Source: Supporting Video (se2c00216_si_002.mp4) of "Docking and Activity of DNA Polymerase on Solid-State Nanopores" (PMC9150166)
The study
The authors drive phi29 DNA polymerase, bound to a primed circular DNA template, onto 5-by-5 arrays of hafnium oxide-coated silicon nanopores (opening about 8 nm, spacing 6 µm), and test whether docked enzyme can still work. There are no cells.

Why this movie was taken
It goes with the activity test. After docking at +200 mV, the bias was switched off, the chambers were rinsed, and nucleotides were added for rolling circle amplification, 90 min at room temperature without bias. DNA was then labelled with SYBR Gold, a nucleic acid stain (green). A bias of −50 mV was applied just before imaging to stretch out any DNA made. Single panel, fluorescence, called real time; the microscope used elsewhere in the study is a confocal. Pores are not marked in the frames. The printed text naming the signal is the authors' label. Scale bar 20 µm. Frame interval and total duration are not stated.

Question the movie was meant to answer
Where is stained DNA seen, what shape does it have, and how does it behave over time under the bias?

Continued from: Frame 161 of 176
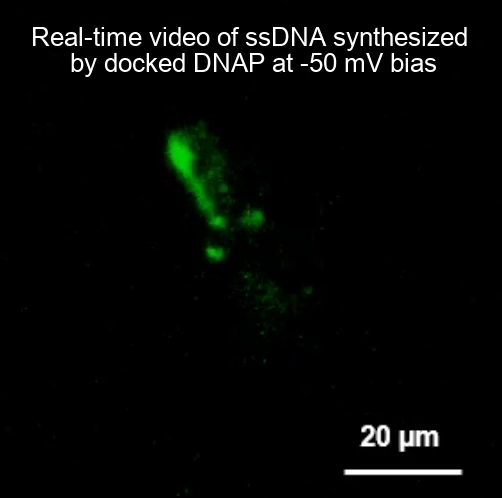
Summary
Phi29 DNA polymerase should copy its circular template repeatedly and displace a long single strand; −50 mV should then pull that negatively charged product away from any pore holding it. Times here are frame numbers only, because no interval is given. The 176 frames hold about 73 distinct images, each repeated two or three times, and the last stays frozen from frame 161.

Stained DNA is present from frame 1, mostly in a tapering mass too thick for one resolved strand. Through frames 4–24 the mass gathers and reopens. By frame 36 a veil of loose coils flanks its dense core. A small blob marks the tail end. The broad end swings about this blob by roughly 1 µm (frames 57–97), slims to about 2–2.5 µm (frame 97), then relaxes (frame 99). The veil fans out by frame 137. Overall reach stays near 18–20 µm whenever the tail is visible.

Blob, clump edge and later patch hold their places to a fraction of a micrometre, so the DNA probably behaves as slack polymer on a few held points. One change lasts: the blob's signal roughly triples between frames 42–57 and 94 onward, and the patch's does so from frame 97, while the core's brightest part shrinks. Slack gathering at the holds, a slow focus shift or a change in contrast could each do this.

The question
The movie answers this partly. It shows where the stain is, what shape it has and how it moves: an elongated mass with a veil and tail, several compact spots and a distant haze (frames 1, 36, 107, 161). The DNA swings, slims, fans and refills reversibly (frames 71–107, 127–137), with held points but no progressive stretching. The only separate strand shows in a single image (frame 88). Stretching before recording, or along the viewing depth, would be missed.

The printed label, ssDNA made by docked enzyme, is not established here. The stain also marks double-stranded DNA, and in other work phi29 rolling circle products start mostly single-stranded and slowly turn double-stranded (PMC4176320). Pores are unmarked, and no pre-synthesis, no-nucleotide, zero-bias or reversed-bias view is included. Continuing synthesis cannot be read from the brightening spots.

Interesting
1. Held DNA may sit on the array. Six compact sites that recur in place (patch, blob, veil knot, clump edge and two spots beyond it; compare frames 36, 77 and 147) fit a square 6 µm grid better than most random layouts, about 1 in 40. I chose them afterwards, one misses by 1.5 µm, and counting every recurring speck removes the fit. Confidence is low. Overlay a transmitted-light pore map and repeat without nucleotides or on a pore-free membrane.

2. The main mass keeps its orientation while swinging about the blob. Flow, or several attachments, could hold it that way; the field of an 8 nm pore should be very weak micrometres away. I am moderately sure of the pivot and unsure of the force. Switch, reverse and remove the bias, and track beads for flow.

3. The haze often brightens as the body slims (frame 97), but not always (frame 161). Empty background often brightens with it, so part is probably overall contrast; the rest could be separate DNA at another depth, some of it untethered. Confidence is low to moderate. Record fast z-stacks at fixed, unsaturated settings, rinse to remove free DNA, then add a single-strand-specific nuclease to test which parts are ssDNA.

